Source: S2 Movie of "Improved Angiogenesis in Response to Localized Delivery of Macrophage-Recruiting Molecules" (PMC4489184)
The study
The authors implant small PEGDA hydrogel discs that release growth factors into a pocket cut in the cornea of living mice, and use fluorescent reporter mice and microscopy to follow how host cells and blood vessels respond to different factors.

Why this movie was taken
It compares early cell behaviour under three gel conditions. Corneas of anaesthetised Csf1r-EGFP transgenic mice were imaged live by confocal microscopy (10X objective), starting 3 hours after implantation. The signal, shown in grey, is EGFP from the Csf1r reporter, which marks phagocytes, including macrophages. Three panels side by side, each from a separate condition: left, blank gel with no growth factor; middle, gel with VEGF (320 ng); right, gel with PDGFBB (320 ng) plus FGF2 (80 ng). One frame every 30 s; the printed clock (mm:ss) runs from 00:00 to 14:30, with 00:00 being the start of imaging. Scale bar 50 µm. The position of the gel is not marked in the frames.

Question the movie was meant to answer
Do the number, movement and division of Csf1r-EGFP cells in the cornea differ between the three gel conditions soon after implantation, and if so how?

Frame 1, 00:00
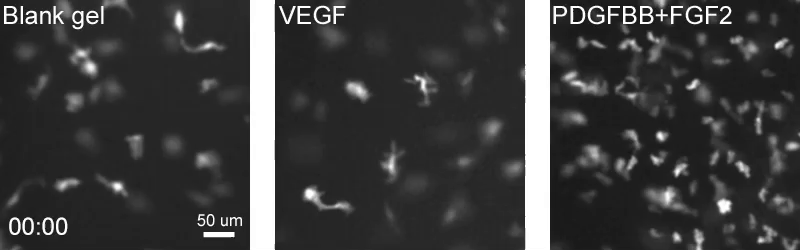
The cornea is a transparent, normally avascular tissue whose stroma houses a sparse network of resident macrophages. In undamaged mouse corneas these cells stay in place while extending and retracting short processes, and after a small epithelial injury they polarise toward the damage without travelling [PMC9939765]. Cutting the pocket wounds this tissue, and in abraded corneas neutrophils leave the limbal vessels and travel to the injury [PMC8329926]. Csf1r-EGFP marks macrophages and monocytes, but neutrophils in such reporter mice also carry it strongly [PMC5834790]. The experiment asks whether released factors alter this early response: VEGF can attract monocytes directly through VEGFR1, whereas PDGFBB and FGF2 might act largely through stromal or vascular cells that then release chemokines.

By this time, three hours after implantation, the phagocyte populations already differ. The blank-gel and VEGF corneas hold roughly 20 and 15 distinguishable cells, several of them stretched or branched, as expected of resident macrophages. The PDGFBB+FGF2 cornea holds about 70 bodies in a field of similar size, mostly short, compact or bent, with few long processes; the close-up shows some lying side by side. Recruitment is the likeliest source, since three hours is short for division to build such a crowd, but a field nearer the limbus or wound could contribute. Touching cells need not be daughters, and one frame cannot show movement or division.

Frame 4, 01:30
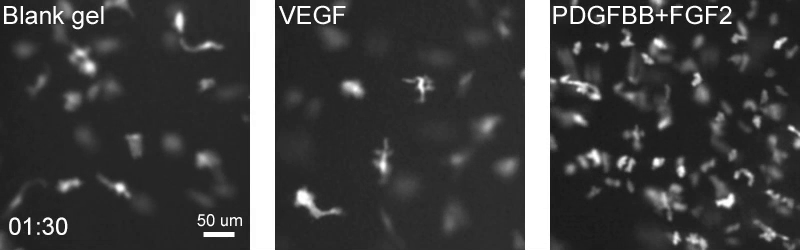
The phagocytes around the PDGFBB+FGF2 gel are actively crawling, while those in the other two corneas largely hold their places. In the crowded cornea, compact cells bend, stretch and round up within 30 s. One small cell near the centre elongates and moves roughly 20 µm in 90 s, while a neighbouring blurred cell stays put, so this is migration rather than tissue drift. That pace resembles the amoeboid crawling of neutrophils or freshly recruited monocytes in other tissues more than slow resident macrophages. This favours recruitment, though the reporter alone cannot identify the cells.

The blank-gel cells keep their forms and spacing. In the VEGF cornea, the cells shift together, as expected from eye movement; the branched cells keep their processes and the tailed cell gains little ground relative to them. VEGF has therefore not visibly mobilised these cells. Contacts form and break among the crowded cells, but no division can be established.

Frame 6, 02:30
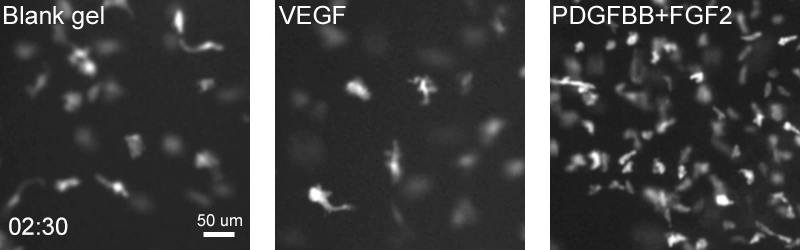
The phagocytes around the PDGFBB+FGF2 gel keep remodelling their bodies quickly, as actomyosin-driven amoeboid cells do when squeezing between collagen lamellae. A bright angular cell in the lower half rounds up by 02:00 and shows a slender foot by 02:30, while a nearby hook-shaped body, about 40 µm long, shortens into a compact form under 30 µm. Two clusters near the lower edge join in a bridge and then part. Left of centre, two cells that were still separate at 01:30 meet in a ring at 02:00 and part again by 02:30. The ring opening looks like division if seen alone, but both bodies existed before it, so it shows contact and release. True mitosis in mammalian cells usually takes tens of minutes and includes a sustained rounded stage. Crawling and brief contacts remain the best reading.

In the VEGF cornea, the tailed macrophage-like cell pushes out and keeps a short side process without clearly advancing past its neighbours, which shift with it. It is probing its surroundings rather than migrating. The blank-gel cells remain essentially unchanged.

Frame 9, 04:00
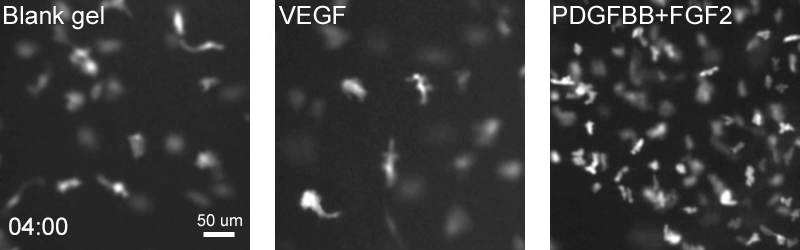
The phagocytes around the PDGFBB+FGF2 gel keep crawling without the crowd gaining ground as a whole. The two cells that had just parted from the ring move in opposite directions: one crawls more than 20 µm to lie against a dim, hooked neighbour, the other heads toward the sparse lower-left region, and by 04:00 they are about 50 µm apart. A compact cell in the upper middle stays short until 03:00, then stretches to roughly 30 µm by 04:00 while the blurred cell beside it holds still. The strand linking bodies near the lower edge is gone by 03:30. Such extension and recoil fits actin-driven protrusion followed by myosin contraction. The cells bordering the sparse lower-left corner change shape but do not fill it, so this looks like local searching rather than a directed wave. No division is evident.

In the VEGF cornea, the tailed cell withdraws its side process over about a minute, and its tail, which reached about 60 µm from the cell body, shortens to about 52 µm while its spacing from neighbours barely changes. The fine processes of nearby cells are again sharp at 04:00, so focus alone does not explain this. It is remodelling in place; the shared shift by 04:00 is tissue movement. The blank-gel cells remain stable, so wounding alone has not made this population motile.

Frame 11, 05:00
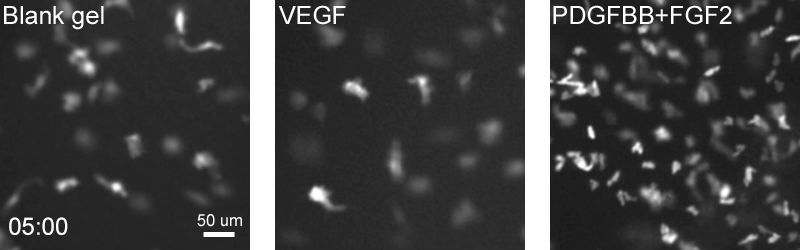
The phagocytes around the PDGFBB+FGF2 gel keep reshaping individually without advancing as a group. Left of centre, a slender cell folds into a forked shape by 04:30 and then compacts, while its elongated neighbour rounds up within 30 s and stays compact. The stretched cell in the upper middle shortens and thickens by 05:00 but moves only a few micrometres. Protrusion and contraction therefore do not always yield net movement, perhaps because these cells are testing gaps between collagen fibres. In the lower half, the bright body and its slender foot form an L, and by 05:00 the foot is nearly free as a thin, dimmer rod. The unequal pieces, and a foot that extended for over two minutes, suggest a slender cell crawling out from beneath a larger one rather than mitosis. The sparse lower-left corner stays unfilled.

In the VEGF cornea, the spindle cell's side processes blur as a deeper or shallower neighbour sharpens, so the tissue has shifted in depth and their retraction cannot be inferred. A short spike also reappears on the tailed cell, so the loss of its side process may partly reflect focus. Its tail, however, is now about 47 µm from body to tip, continuing the shortening already seen in a sharp frame, while its body gains no ground. The blank-gel cells remain stable.

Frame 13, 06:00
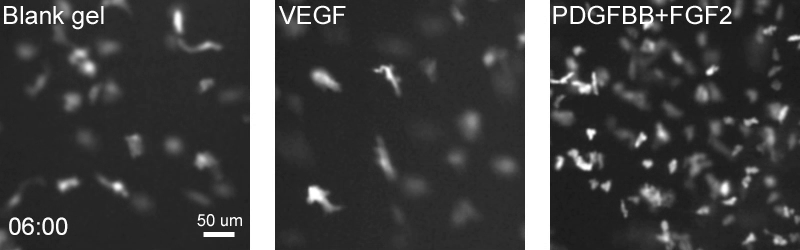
The phagocytes around the PDGFBB+FGF2 gel keep crawling over short distances, each with its own rhythm. Beside the sparse lower-left region, a rod-shaped cell shortens and moves roughly 15-20 µm in a minute toward a compact neighbour that stays put, so it is migrating. Two slender cells nearby, whose overlap had looked like one forked body, come apart by 05:30, and one heads as a narrow rod into the sparse region. This unsynchronised cycling suggests that each cell controls its own actomyosin protrusion and contraction, with no shared direction.

Farther right, the foot of the bright body is now a separate slender cell. Just above it, an elongated, lobed body about 35 µm long narrows to a neck by 06:00. Either could be taken for division, but neither body had stayed rounded in the preceding minutes.

In the VEGF cornea, the abrupt displacement after 05:30 is not a migratory burst: upper cells shift by up to about 50 µm, while the tailed cell barely moves. This graded, shared shift fits eye motion, possibly during the scan, and also explains the spindle cell's tilt. The tailed cell's tail remains short, about 45 µm from body to tip, although fine detail has sharpened again, so its retraction is real. The blank-gel cells remain stable.

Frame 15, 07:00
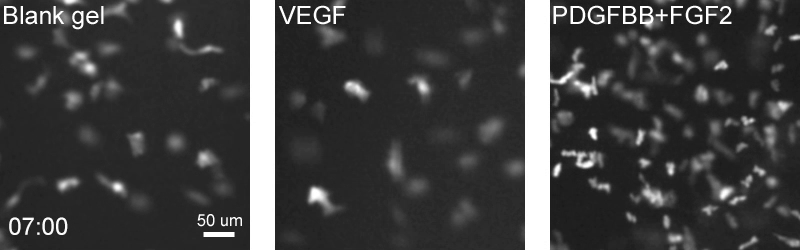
The phagocytes around the PDGFBB+FGF2 gel continue to crawl and now form chain-like contacts. A compact cell in the upper part travels roughly 20 µm in a minute, while its blurred neighbour stays put. The slender cell that entered the sparse lower-left region covers a similar distance and shortens into a compact body, probably by contracting its rear. Just above it, two separate cells close their gap and touch, while the hooked group nearby stretches into a beaded row. Cells meeting or lining up in the same matrix gap could explain this, as could local attraction between them; one minute cannot separate these. These contacts come from approach, not division.

On the right, the necked body parts by 06:30 into two bodies of nearly equal size and brightness, about 25 µm apart. Equal halves are what division would give, and this is the best candidate so far. Yet the parent was stretched and lobed for the preceding two minutes instead of rounded, and it had been a bent chain at 02:00, so two attached cells crawling apart is likelier.

In the VEGF cornea, the upper cells return by 06:30 to where they stood at 05:30, the spindle cell's tilt reverses, and the tailed cell again barely moves, so the jump was eye motion. The blank-gel cells remain stable.

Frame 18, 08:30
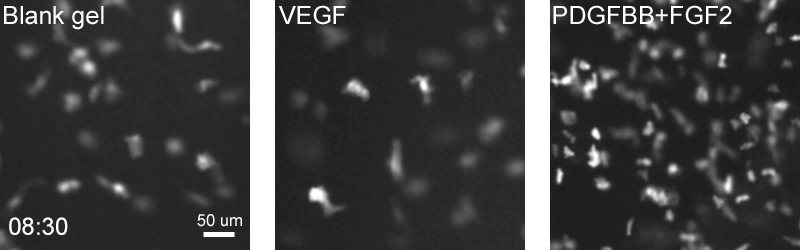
The phagocytes around the PDGFBB+FGF2 gel are now breaking many of the contacts they had just made, though not all. On the left, the beaded row loses its end cell by 07:30, and the hooked part then folds into a dense upright body that extends a short spike by 08:30. To its right, a rod-shaped cell broadens against a neighbour and draws away again within about a minute, while the bright compact cell between these sites stays put. Beside the sparse lower-left region, by contrast, the two cells that met at 07:00 pack so closely that they look like one body by 08:30. The slender cell below crawls a further 15-20 µm into the sparse region. Such varied contacts fit chance encounters in shared matrix gaps better than sustained swarming.

A compact cell in the upper part stretches and becomes two-lobed by 08:30. Without a sustained rounded stage, a cell squeezing through a constriction, or two overlapping cells, is likelier than division, but its later fate will matter. The two equal bodies on the right remain separate.

The VEGF cells shift and return together, consistent with eye motion, and the tailed cell gains no ground. The blank-gel cells remain stable.

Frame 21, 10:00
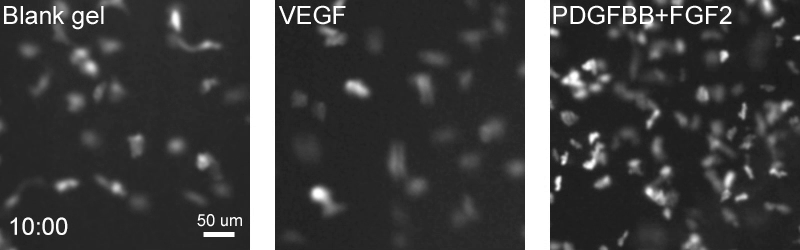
The phagocytes around the PDGFBB+FGF2 gel keep exchanging partners as each cell crawls and contracts on its own cycle. In the upper-left group, stretched cells meet in a nearly closed ring by 09:00, a triangular neighbour draws in and rounds up, and by 10:00 the ring has split into separate compact bodies. The bodies came from cells already gathered there, so this is contact and release, not division. To the right, a compact cell holds until 09:00, then sends an arm toward a dim strand of cells and becomes a rod of roughly 30-35 µm. Its body follows, consistent with protrusion and rear contraction. The slender cell in the sparse lower-left region travels another 20 µm and nears the lower edge; it has covered more than 50 µm since 05:30, so that region is passable even though the crowd has not entered it.

The upper cell that was two-lobed at 08:30 is a single compact body again by 10:00, which argues against division.

In the VEGF cornea, cells blur together by 09:00 and then hold position. The spindle cell's doubled outline is steady from frame to frame, so focus or an overlapping neighbour is a likelier cause than motion. The blank-gel cells remain stable.

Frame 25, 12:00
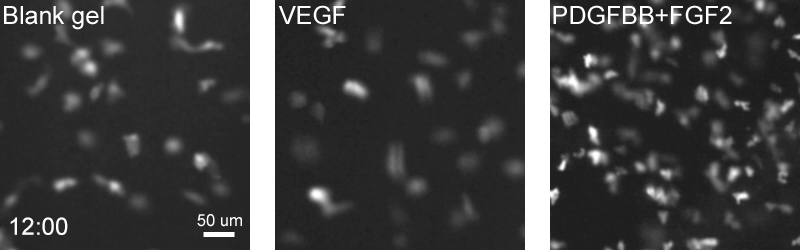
The phagocytes around the PDGFBB+FGF2 gel keep regrouping, each still crawling independently. The separated bodies of the upper-left group bridge by 10:30 and pack into one dense mass by 12:00, so contacts there recur, perhaps through a shared matrix gap or local attractant. Below, the dense upright body parts at 11:00: its upper portion meets the cell above while a compact piece stays behind, as expected if it held several cells.

A curled cell extends a thin side arm by 11:00, and by 11:30 a brighter and a dimmer body lie there, then draw roughly 30 µm apart. A brighter and a dimmer cell lay at this same place at 09:00 and overlapped by 10:00, so this is two cells separating again, not division. A broad, textured cell on the left stays put throughout, showing that not every phagocyte here is migrating.

In the VEGF cornea, the tailed cell re-extends its tail, from about 46 to 56 µm between body and tip, without moving its body. Focus hardly changes over these two minutes, so the growth is probably real, and it reverses the earlier shortening: this macrophage-like cell cycles a long process while staying in place, as a surveying cell would. The blank-gel cells remain stable.

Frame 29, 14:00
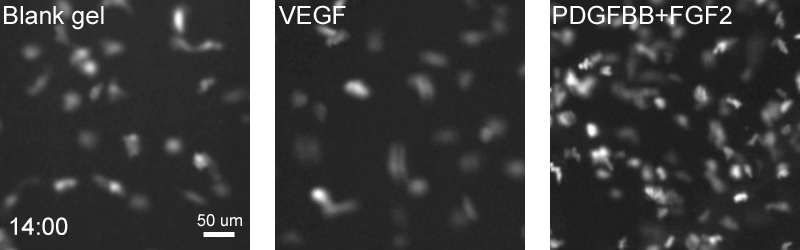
The phagocytes around the PDGFBB+FGF2 gel keep joining and parting, and the cells bordering the sparse lower-left region show both. At the left edge, two cells stretch toward each other and form a bent strand about 45 µm long by 13:00, which shortens by 14:00. A thin, irregular cell crawls roughly 15-20 µm to the bright dense group and lies against it from 13:00. Farther right, two neighbours touch by 13:00 and separate again by 14:00.

An elongated two-part body below the dense group stretches at 12:30, parts by 13:00 and leaves two bodies about 40 µm apart by 14:00. This looks like division, but the body formed when two separate cells met at 07:00 and then stayed packed together, so it is most likely the same pair coming apart after some six minutes in contact. Contacts here can thus last from under a minute to several minutes. The broad textured cell still holds its place, perhaps a resident macrophage.

The blank-gel and VEGF cells remain essentially in place; the VEGF tailed cell adds about 6 µm, bringing its tail back to its starting length. Fourteen minutes without convincing mitosis cannot exclude infrequent division.

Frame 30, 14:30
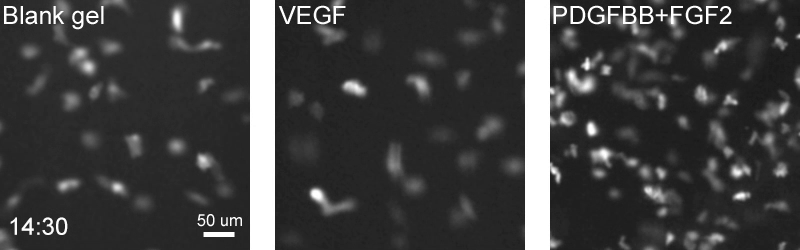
The phagocytes around the PDGFBB+FGF2 gel are still reshaping and exchanging contacts as the recording ends, with no sign of settling. In the upper-left group, the angular bright body rounds into a smooth crescent within 30 s, and an oval cell to its right stretches upright to roughly 25-30 µm, its end meeting a dim strand. Near the dense bright group, a faint neighbour now bridges toward the next cell. The bright compact cell and the broad textured cell hold their places, so motility remains uneven.

The VEGF cells shift by a few micrometres, mostly together, and the blank-gel cells remain stable. In these fields, PDGFBB+FGF2 therefore goes with more numerous and more motile phagocytes: those followed for at least five minutes typically end about 20 µm from where they began, against about 5 µm or less in the other two corneas, where much of that is tissue shift. VEGF resembles the blank gel in body movement. The crowd predates imaging, so recruitment is probable but unseen; no convincing division appears. The combination cannot separate PDGFBB from FGF2, and single fields leave placement and variation between mice open.

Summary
The corneal stroma keeps sparse resident macrophages that probe the matrix and respond to injury, largely from fixed positions [PMC9939765]. Three hours after implantation (00:00), the blank-gel and VEGF corneas hold roughly 20 and 15 distinguishable Csf1r-EGFP cells, partly branched or stretched. The PDGFBB+FGF2 cornea already holds about 70, mostly compact bodies, probably recruited before imaging began.

From 00:00 to 14:30, these crowded phagocytes crawl with amoeboid cycles of stretching and rounding, probably driven by actin protrusion and myosin contraction. Some cover 15-20 µm in a minute, and one slender cell travels more than 50 µm through the sparse lower-left region (05:30-10:00), while others stay put. Their directions show no common heading, their pace does not fall, and they repeatedly join and part: two cells meet at 07:00, stay packed together and separate by 13:00, while other contacts last under a minute.

The blank-gel cells keep their positions throughout. The VEGF cells shift mainly with the tissue, notably at 06:00, when they jump and return. One VEGF cell shortens its tail by about a quarter (02:30-06:00) and regrows it (10:30-14:00) without moving its body. Wounding with a blank gel, or with VEGF, therefore did not visibly set these cells migrating.

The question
The movie answers partly. Number and movement differ: the PDGFBB+FGF2 field holds three to five times more bodies, and its cells typically end about 20 µm from their start when followed for at least five minutes, against about 5 µm or less in the other fields. Its cell number does not visibly rise during the recording. VEGF resembles the blank gel.

Division is unresolved. The splits near 02:30, 11:30 and 13:00 involved cells that had been separate earlier. The foot leaving the bright body by 05:30 was much smaller than its partner. The best candidate is a lobed body that parts into two equal halves at 06:30, but it was stretched, not rounded, beforehand. Fourteen minutes is too short to compare rates. Arrival was not filmed here; a companion recording of the same gel type at 3.5 to 5 hours shows cells packed along the limbal vessels and is described as showing migration toward the gel. That supports recruitment, but also means a field near the limbus would look crowded. One field per condition, unmarked gel positions and the combined factors prevent firm causal attribution.

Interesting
1. The fast, compact cells crawl more like neutrophils or new monocytes than resident macrophages. Neutrophils change shape quickly and outpace most other immune cells in tissue [PMC9038224], and they carry this type of reporter strongly [PMC5834790], so the crowd may be mixed. Moderately sure. Imaging Csf1r-EGFP with Ly6G, Ly6C, CCR2 and F4/80 labels would identify them; blood-cell labelling or CCR2 blockade would test recruitment.

2. The crowded cells repeatedly gather and part at the left-hand sites without advancing together (07:00-14:30), although the sparse region beside them can be crossed. Shared collagen gaps or a weak local attractant could hold them there. The regrouping is clear, its cause uncertain. Second-harmonic imaging of collagen with cell tracking would test whether contacts follow gaps; chemokine or LTB4-receptor blockade would test attraction.

3. A broad, textured cell stays put among crawlers (through 14:30), while the VEGF tailed cell retracts and regrows a long process in place. Both may be resident macrophages that survey without travelling. The tail cycle is fairly secure, because the tail was short in a sharp frame and regrew while focus was steady; the identity of both cells is less so. Labelling residents before surgery by fate mapping, then taking fast z-stacks, would show whether origin predicts motility.

